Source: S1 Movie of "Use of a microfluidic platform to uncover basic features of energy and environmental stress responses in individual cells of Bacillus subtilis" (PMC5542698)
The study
The authors grow Bacillus subtilis in a microfluidic device under constant medium flow, switch to medium containing a stressor, and follow single-cell lineages to study activation of the general stress sigma factor σB.

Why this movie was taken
It is part of the energy-stress experiments. The stressor is 40 µM CCCP, an inhibitor of oxidative phosphorylation that depletes ATP. The strain is MTC1801, called wild type here (immotile hagA233V, lacking the blue-light sensor YtvA, all four other RsbR proteins present). Only the GFP channel is shown, in grey: the PrsbV-mNeonGreen reporter, brighter when σB is more active. Cells grow in narrow vertical side channels, eight of them in view; the mother cells are toward the bottom and the feeding/waste channel is along the top. One frame every 10 min; the printed clock (hours:minutes) runs from 00:00 to 26:30. The label "40 uM CCCP" appears when CCCP is introduced. Temperature about 37°C; no scale bar.

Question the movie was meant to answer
Does reporter brightness in the cells change after CCCP is introduced, and if so when, how alike across channels, and how does it behave over the following hours?

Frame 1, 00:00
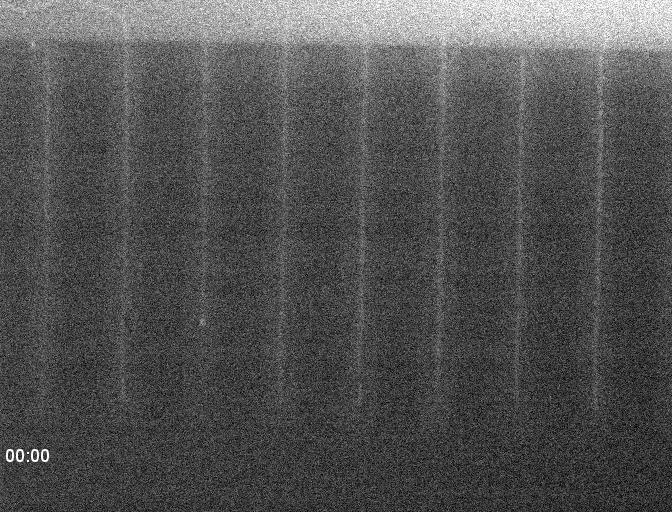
Each narrow channel holds a file of immotile *B. subtilis* descending from a mother cell at its closed end, with growth pushing daughters toward the flowing medium. In well-fed cells, other work shows that the anti-sigma factor RsbW binds σB and keeps it from RNA polymerase, while RsbW's kinase activity keeps the antagonist RsbV phosphorylated and inactive (PMC7522486). Energy stress acts through the phosphatase RsbP with its partner RsbQ; environmental stress acts through the RsbR-containing stressosome and RsbU. Either route dephosphorylates RsbV, which then captures RsbW and frees σB. Because σB transcribes its own operon from PrsbV, the mNeonGreen reporter reads out that release. CCCP will carry protons across the membrane, collapse the proton motive force and lower ATP, testing the energy branch.

CCCP has not yet been introduced, and σB appears largely held in check: all eight files are only faint lines barely above background. The faint signal could be basal PrsbV expression, autofluorescence or both, and small differences between files are too near the noise to interpret. The third file from the left is the exception in shape: it stops well short of its closed end, with a small bright spot at its inner tip, too small to read as a σB response and possibly a damaged cell or debris. The brighter feeding channel is probably mostly medium fluorescence, not reporter. Individual cells and divisions cannot be resolved in a single frame, so growth is assumed here rather than seen.

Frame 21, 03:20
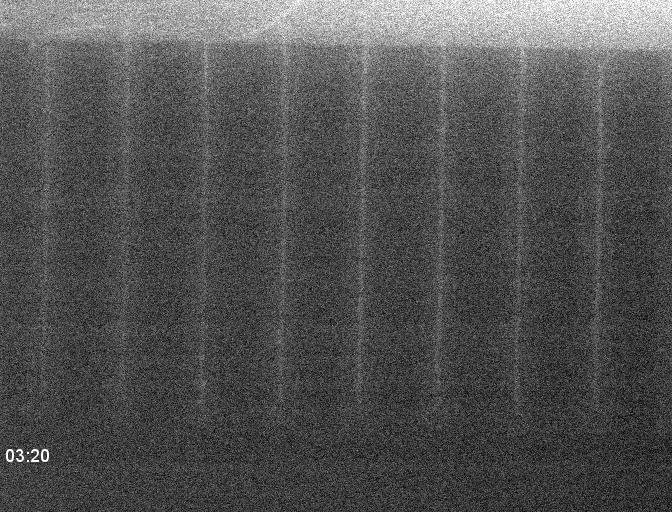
ΣB remains held in check through more than three hours of unstressed flow. All eight files stay faint lines close to background, and none rises beyond frame-to-frame noise, so flow and repeated imaging alone produce no detectable shared PrsbV induction. The cells are growing meanwhile: although single cells stay unresolved, the faint brightness differences along the files drift outward, on average about 1.4-fold farther from the closed end every ten minutes, which means a doubling in roughly 20–22 minutes. mNeonGreen is stable and is lost mainly by dilution, so a flat signal in cells growing this fast means little new reporter is being made. This is the baseline against which CCCP, still not introduced, will be judged.

The third file fills its empty inner end: the bright spot at its tip moves inward in two steps and reaches the closed end by 00:20, either because the cells grew into the gap or because the file slid inward. The spot stays bright there until about 02:20, then dims to a fainter spot lying just outward of the closed end. It is too small and local to read as σB activation, and could be a damaged cell or debris.

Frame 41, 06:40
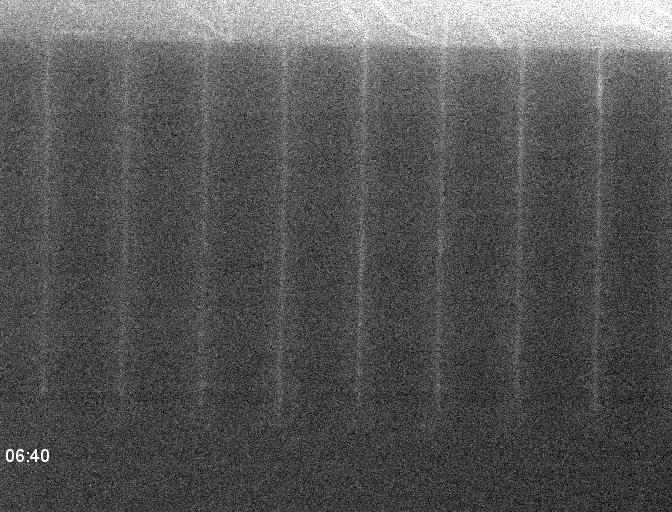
ΣB still appears to be held in check nearly seven hours in, with CCCP not yet introduced: all eight files remain close to background and no sustained rise runs along any of them. The cells nearest the mouth of the last file on the right look brighter at 06:40, but only in that frame, so a brief, weak σB pulse cannot be told from noise or from cells passing in the channel.

The fourth file loses its innermost cells at 04:50: the signal near its closed end drops to background over about a sixth of the file, then the gap fills again from the outer side by about 05:50. The mother cell and its nearest relatives therefore probably lysed or were displaced, and their neighbours grew or slid inward to replace them. Nothing shows σB activation in those cells beforehand, so loss of cells happens here without the stressor.

The files keep expanding at about the same pace as before. Thin curved strands in the feeding channel near several mouths change position and become more numerous; they are probably chains of daughter cells pushed out by growth, though cells lodged from upstream could look the same, so some of that channel's brightness comes from cells. The third file's faint closed-end spot persists, too local to signify a σB response.

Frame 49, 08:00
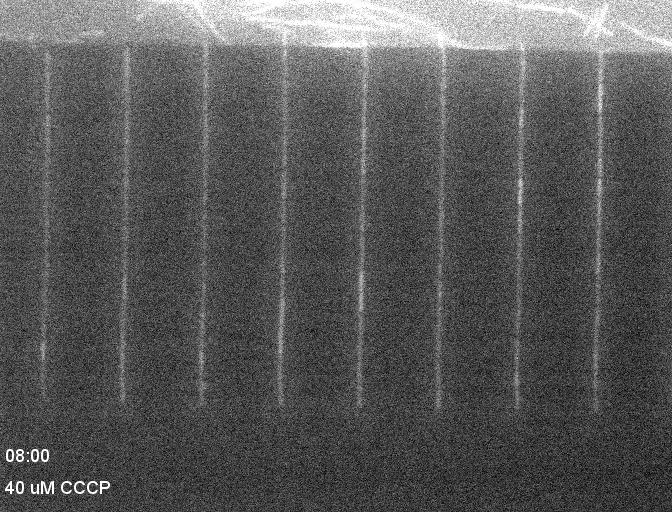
ΣB is now being released in all eight files, the first rise beyond noise. CCCP enters at 07:20; the cells stay at baseline through 07:40, are slightly brighter in most files at 07:50, most noticeably toward the closed ends, and rise along every file by 08:00 to nearly twice their baseline. The 30–40 minute delay probably combines CCCP arrival, falling ATP, RsbV dephosphorylation by RsbQP, then transcription and mNeonGreen maturation. Low ATP should also weaken RsbW's kinase activity, leaving more RsbV able to capture RsbW. The reporter does not show which step dominates.

Timing is similar across channels, but cells differ in strength: short segments stand out near the closed end of the first file, deeper than midway in the fifth, and nearer the mouth in the seventh and eighth. These are probably single cells or short chains with earlier or stronger σB release. Sharper focus from 07:50 may exaggerate the step, but would not easily explain such local differences.

Strands in the feeding channel also brighten and multiply, consistent with σB activation in expelled cells, although accumulation contributes.

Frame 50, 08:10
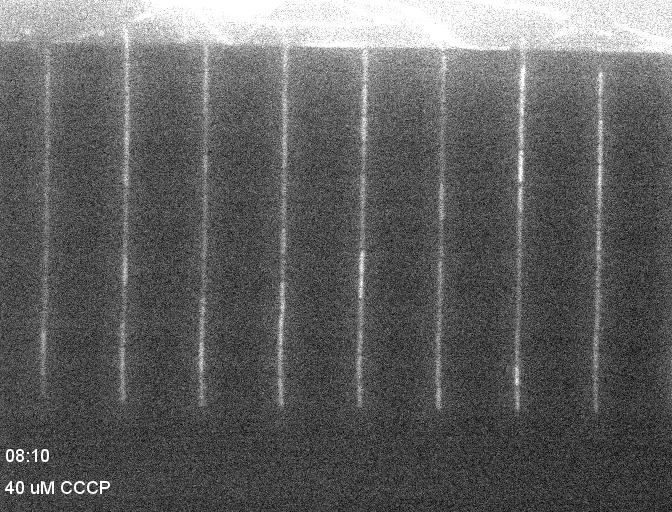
ΣB output keeps rising, and it does so cell by cell: at 08:10 all eight files are brighter than at 08:00, so that step was not just a focus effect. Bright stretches now end abruptly against dim neighbours, most clearly in the fifth and seventh files, where new ones appear near the mouth and closed end of the seventh. Neighbours in one channel should receive similar CCCP, so the contrast probably reflects differences in how strongly or how early each cell releases σB.

Growth has slowed just as σB is released. The marked segments lie only about 1.14 times farther from the closed end than at 08:00, alike in all eight files, and the outermost move most, as expected if cells along the file are elongating. That is close to an hour per doubling, against roughly 20–22 minutes before CCCP, and movement between 07:50 and 08:00 was smaller still. The slowdown fits a sudden energy shortage, although ATP is not measured. CCCP has not stopped growth, and reporter synthesis must be outpacing the reduced dilution. The eighth file now ends short of its mouth, probably because its outermost cells were swept away.

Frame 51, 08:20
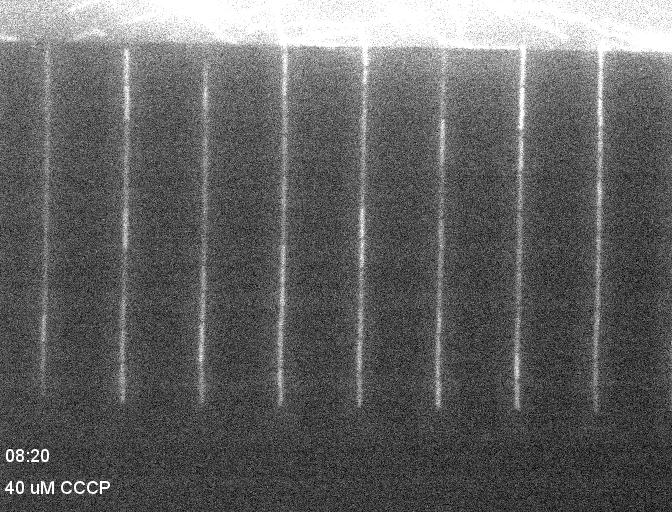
The σB-active cells are speeding up again, and growth now carries the pattern of activity toward the mouths. Bright segments in the second, fifth, sixth and seventh files, and the sharp bright-dim boundary in the fourth, each move outward to about 1.2-1.3 times their earlier distance from the closed end, and the segments lengthen. Such proportional movement means elongation along the whole file, with a doubling time near 30 minutes, about twice the pace of the previous ten minutes. The slowdown at CCCP onset was therefore brief, and the cells begin to regain growth while σB output is still high.

Growth at this rate should dilute existing mNeonGreen by about a fifth in ten minutes. The files nevertheless brighten a little further on average, to about three times their pre-CCCP level, so PrsbV remains active. The rise is slowing in some cells, though: the fifth file's segment looks no brighter, perhaps slightly dimmer.

The eighth file has grown back to its mouth, while the third now ends short of its own, probably after losing its outermost cells.

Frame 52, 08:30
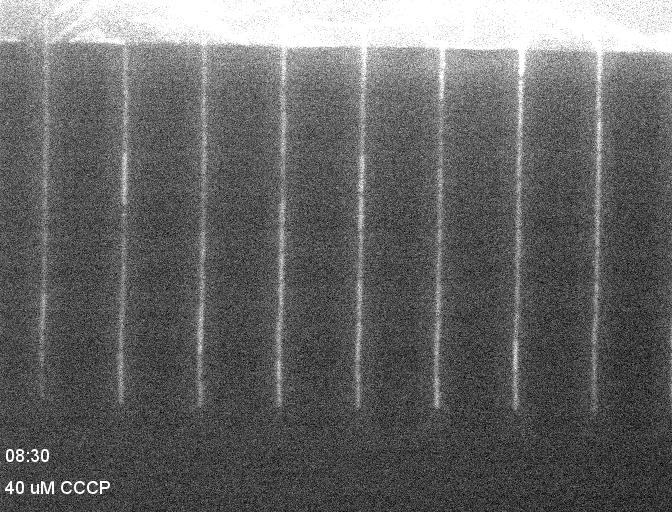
ΣB output has stopped climbing and may be starting to fall: as the bright segments of the second, fifth and seventh files lengthen, they become dimmer or less distinct from their neighbours. If PrsbV were still fully active, synthesis should offset dilution by growth, so new mNeonGreen production has probably slowed. The cells may be partly restoring ATP, or RsbW may be recapturing σB; the rsbV-rsbW-sigB operon is itself σB-dependent, so more RsbW is made too. The files also look softer, so defocus may account for part of the drop.

Elongation has not slowed. Segments in the second and fifth files and the fourth file's boundary again reach about 1.25-1.3 times their earlier distance from the closed end, supporting the estimate of roughly 30 minutes per doubling. The second file's outermost bright cells have been pushed out, the sixth file's bright segment now reaches its mouth, and the third has grown back to its own. Expulsion thus removes responding cells, while those nearest the closed ends remain to show each lineage's later response.

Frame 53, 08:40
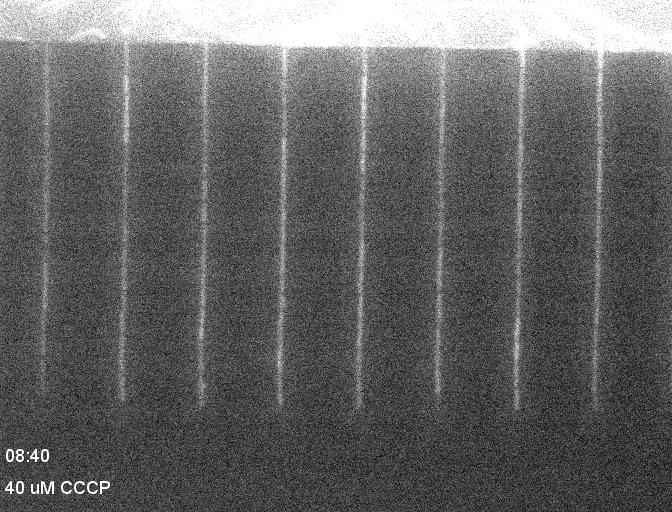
The first σB response now looks like a pulse being thinned by growth: the bright stretches move and lengthen, but no clear new ones appear. The second and fifth files' segments, the fourth file's boundary and the outer edge of the seventh file's innermost segment all reach about 1.3 times their earlier distance from the closed end. Cells therefore double in roughly 25-30 minutes despite CCCP, so they must still make enough ATP for biosynthesis, probably largely by glycolysis.

The sixth file loses its innermost cell or cells. Its closed end was among its brightest parts at 08:30, but by 08:40 that short stretch is empty and the file stops just short of the channel's end. Dilution cannot remove stable mNeonGreen so fast, so the mother cell probably lysed or leaked its contents; one case does not show that CCCP or σB caused it. The same file's bright segment has also gone from its mouth, where the same expansion would carry it out.

Elsewhere, signal holds or falls slightly. Growth alone would remove about a quarter of the mNeonGreen per cell volume, so PrsbV probably remains partly active in some cells, though noise and the bright feeding channel limit that comparison. The seventh file's innermost cells stay brighter than their outward neighbours, keeping a responding lineage in view.

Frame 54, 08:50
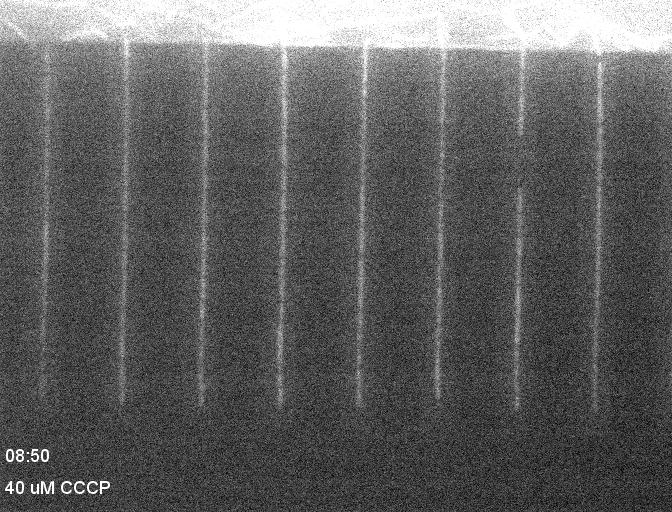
ΣB output keeps fading as growth thins the first pulse. The inner edges of the bright stretches in the second and fifth files move out to about 1.3 times their earlier distance from the closed end. The second file's stretch is now confined to its mouth, so much of its bright progeny has been expelled. No clear new σB-active segment replaces them, and the files look more uniform, as expected if PrsbV activity has fallen and dilution dominates.

The seventh file has broken: a gap separates an outer chain from the inner cells. The gap falls to background, below even the faint line of unstimulated cells, so cells are probably absent or have lost their contents, rather than switched off σB. The chain may have parted at a division site, with flow pulling the outer part outward, or a cell may have lysed; one such break does not establish CCCP killing. The inner lineage remains, still somewhat brighter nearer the closed end. The eighth file has also lost signal just inside its mouth, probably from outer-cell loss.

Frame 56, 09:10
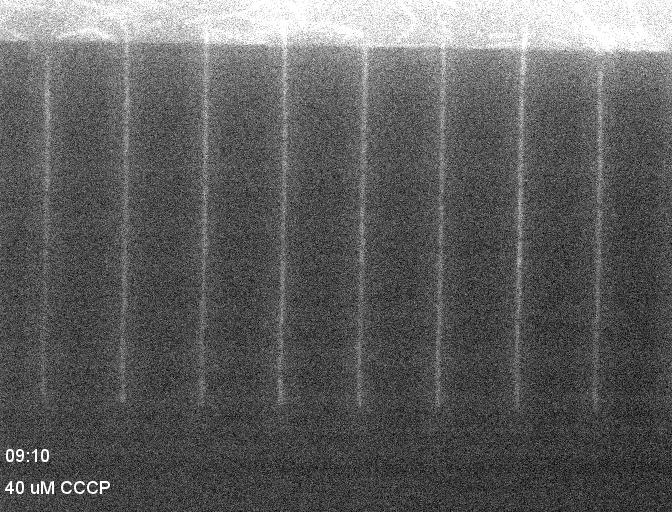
The σB response keeps decaying as growth carries its products out: by 09:10 the files are fainter and more even, with no clear new bright segment. In the first file the brighter stretch has moved to the outer part, while the cells behind it stay dim. In the seventh, the brightest cells have moved from near the closed end to about midway. At the earlier growth rate, twenty minutes would dilute existing mNeonGreen by roughly 40%. The fade therefore fits low PrsbV activity without needing reporter degradation, although weak residual synthesis would be hard to detect.

The seventh file's gap had closed by 09:00. Expansion of the inner chain by about 1.3-fold would be just enough to fill it, so growth probably closed it, though sliding of the outer chain could have helped. The bordering cells evidently remained viable, which favours a local parting or isolated cell loss over widespread killing by CCCP. This regrowth under continuing stress suggests that the cells have adjusted their energy supply enough for RsbW to hold σB again, although ATP itself is not measured.

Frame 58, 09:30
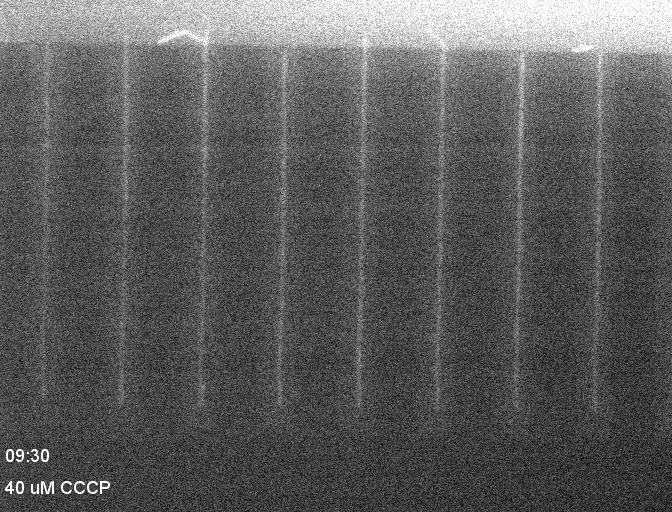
ΣB output has fallen far but not fully: by 09:30 the reporter in all eight files is still above its pre-CCCP level, by about a quarter of the peak rise on average. Growth keeps carrying the last products of the first pulse outward. The seventh file's brighter stretch, about midway along at 09:10, lies in its outer part by 09:30, and a weak bright patch in the fourth file also moves outward at roughly the earlier 1.3-fold per ten minutes.

The decline is also slowing. Between 09:20 and 09:30 the cells near the closed ends hold most of their remaining signal, although growth at this pace would dilute it by about a quarter. Those cells probably still make some mNeonGreen, so PrsbV has not shut off completely, though the difference is small for a single interval. No clear new σB-active segment appears, and the slight brightness at the third file's closed end is the spot that has been there since before CCCP.

At 09:20 the feeding channel is still crowded with strands, but by 09:30 flow has swept most away, leaving a bent chain at the third file's mouth and a short piece near the eighth's. The channel dims as they go, so expelled cells did contribute to its brightness. The fourth and seventh files no longer protrude beyond their mouths, so their outermost cells were probably lost in the same clearance.

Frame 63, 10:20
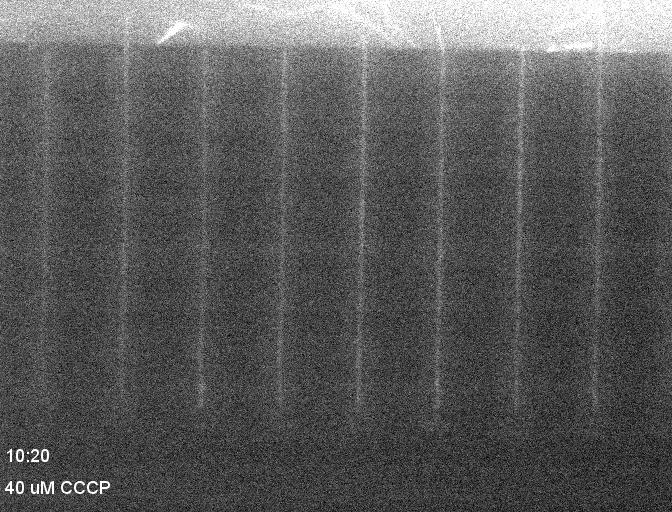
ΣB is weakly active a second time in most files before the reporter resumes its decline. From 09:30 to 09:50 the fall stops, with average signal steady at about a quarter of the peak rise, and cells near the closed ends of the third to seventh files become somewhat brighter. Focus may add to the brightening, but summed across the full width of the lines the signal also stays level. Growth has not paused to explain this: faint stretches still move outward about 1.35-fold per ten minutes, so existing mNeonGreen should have lost nearly half its concentration in twenty minutes. New reporter must therefore be made in many cells at about the same time. This looks like a small echo of the first pulse, perhaps as RsbV again briefly exceeds RsbW, although neither protein nor ATP is measured.

New bright stretches make the echo visible in single lineages. In the fifth file one lies near the closed end at 09:40, then moves through the inner half to midway by 10:20. In the seventh, one appears near the closed end at 09:40 and travels outward over the next frames, while the brighter outer stretch of 09:50 is gone by 10:00, probably expelled.

From 09:50 the signal falls again and by 10:20 is about an eighth of the peak rise above baseline. The third file's closed-end spot stays where it was before CCCP, so an unusual cell or debris is likelier than a new response. The strand lodged near the eighth mouth roughly doubles in length, probably because its cells are growing, though reorientation or added cells could contribute.

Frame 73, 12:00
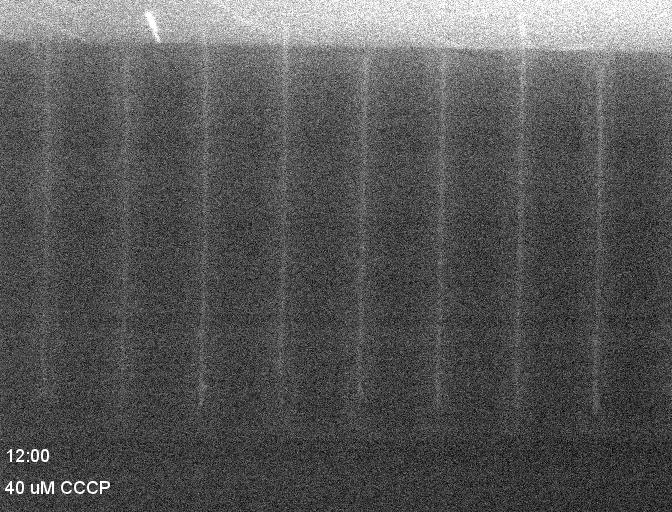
ΣB settles back into its held state as CCCP exposure approaches five hours. The remaining excess reporter in most files fades between 10:20 and about 11:00, after which all eight lie near their pre-CCCP level through 12:00; slight brightening in the outer sixth to eighth files at 11:40 does not clearly persist. The fifth file's brighter stretch reaches the outer part by 10:30 and no longer stands out. At the current pace of growth, 100 minutes would dilute old mNeonGreen more than tenfold, so the remaining faint signal is probably basal PrsbV expression or autofluorescence rather than leftover pulse. Fresh pulses, if any, are too small or brief to see.

File ends still extend beyond the mouths and withdraw, as in the seventh and fifth, consistent with continued growth and loss of outer cells. The third file's closed-end spot also stays put.

The strand near the eighth mouth shortens and changes shape repeatedly, so its earlier lengthening is weak evidence of growth. The bright body between the second and third mouths pivots by 10:40, then keeps its length for 80 minutes, suggesting non-growing cells or debris.

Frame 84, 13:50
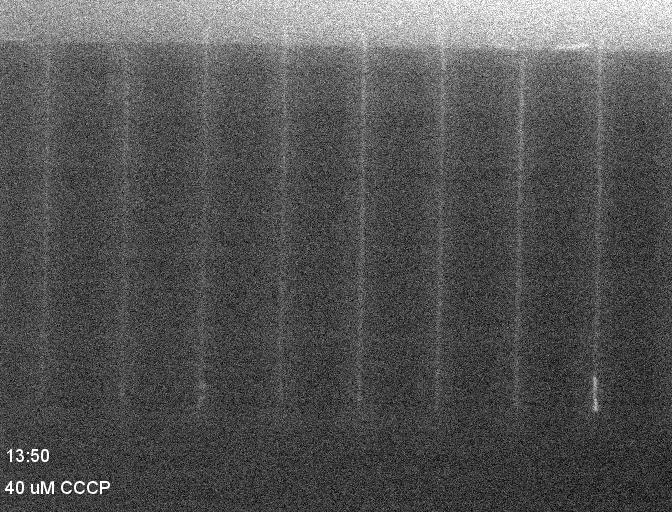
Most cells still hold σB in check more than six hours into CCCP, but the mother cell of the eighth file, or a short chain including it, now makes reporter strongly. The closed end of this file is perhaps slightly bright at 12:40, clearly so by 13:00, and brightens further through 13:50, while its outward neighbours stay dim. As CCCP is constant and no other file rises in step, this is probably a local, stochastic σB release, as when RsbV activity in one cell briefly exceeds RsbW's holding capacity. An individual energy defect or injury could also cause it.

The bright stretch lengthens only about 1.5-fold from 13:00 to 13:50, whereas a 30-minute doubling would give about threefold. This lineage therefore seems to grow slowly, and reduced dilution would help mNeonGreen accumulate. Whether slow growth is a cause or a consequence is unclear. Outer ends of several files still extend and withdraw, suggesting that growth and loss continue elsewhere.

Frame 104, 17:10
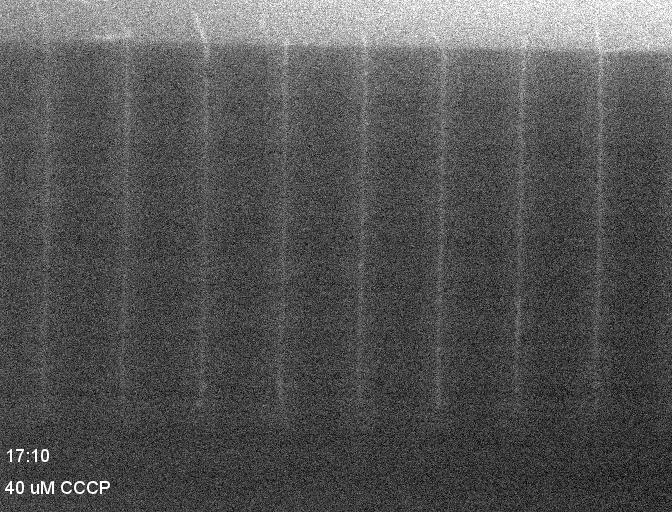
Most cells still hold σB in check nearly ten hours into CCCP, but two mother lineages that made reporter strongly are lost. In the eighth file the loss is stepwise and in place: the part nearest the closed end dims at 14:00, only the outer half stays bright at 14:10, and that too is gone at 14:20. Switching off PrsbV cannot explain this, as mNeonGreen is stable and even fast growth would only halve it, and ejection is unlikely because the outer half stayed put while the inner dimmed. The cells therefore probably lysed or leaked their contents one after the other. The closed end stays dark for about half an hour before neighbours fill it again.

The sixth file repeats the sequence. Its closed end brightens from about 14:40, is brightest at 15:20 and is empty at 15:30, then refills by about 16:00. In both files strong σB output in slow or stationary cells comes before abrupt loss, so an injured or failing cell is at least as likely as a chance σB pulse; whether σB marks or causes the failure is unknown.

Elsewhere, no rise is shared. The seventh file breaks briefly at 15:40 and is whole again ten minutes later. A bright stretch in the outer third file moves outward about 1.4-fold from 16:50 to 17:00, probably a small pulse carried by growing cells, and the seventh file's inner part is slightly brighter at 17:10. Chains still emerge from mouths and are swept away.

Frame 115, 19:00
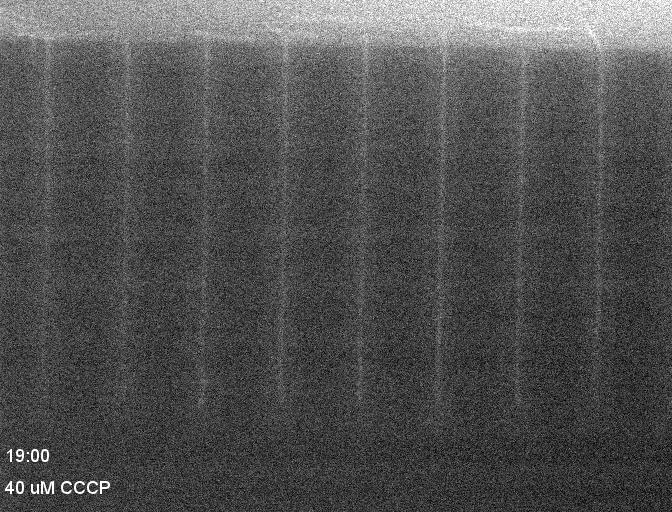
Most cells still hold σB in check after nearly twelve hours of CCCP, with no rise in reporter shared across the eight files. The seventh file's brighter inner stretch at 17:10 no longer stands out by 17:30. Slight brightening near its mouth at 18:40 and at the fifth file's closed end at 19:00 is too weak or brief to call a new σB pulse. The third file's closed-end spot persists without spreading.

Growth probably continues. The sixth file stops short of its mouth at 18:20 and reaches it again by 18:40, as expected if elongating cells replace lost outer ones. By 19:00 the eighth file continues into a long chain bent along the feeding channel, probably daughters still joined after division, although a lodged strand could look similar. That supports the idea that neighbours survived this file's mother-lineage loss and refilled the space. Such growth at low reporter signal fits metabolic adjustment to CCCP, but ATP is not measured and very small pulses could be missed.

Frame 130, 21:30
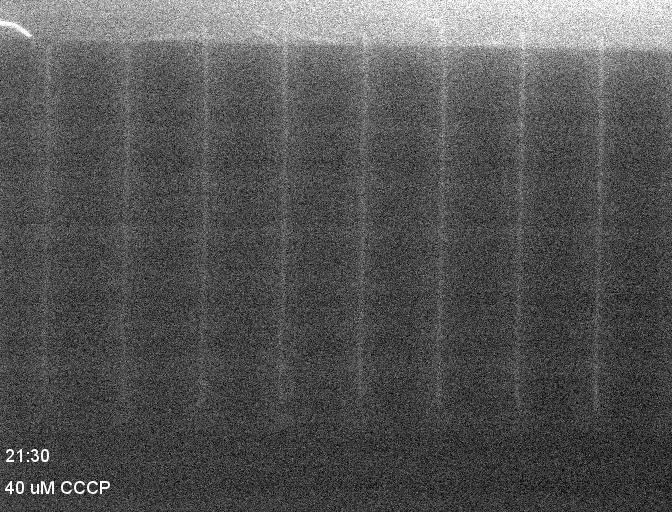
Most cells still hold σB in check 14 hours after CCCP arrived, but isolated lineages probably release it briefly. In the fourth file a brighter stretch lies in the inner part at 19:20, is strongest at 19:30 and reaches about midway by 19:50, roughly 2.4 times farther out, then continues outward to 20:00. This matches a doubling of about 23 minutes, so these are probably growing cells carrying mNeonGreen from a small, unsynchronised pulse. In the seventh file a similar stretch stands out near the mouth at 20:40; its path there from 20:20 is too faint to follow securely. Neither persists in place, as expected if growth carries it out. The pace also shows that cells now grow nearly as fast as before CCCP.

A curved strand beside the first file's mouth behaves differently. It is small at 20:20, then stays put and brightens until by 21:30 it outshines every file. It may be a lodged chain with sustained σB activity and little dilution, but stressed or dying cells are possible, and it lies outside the followed lineages. The third file's closed-end spot is fainter than before.

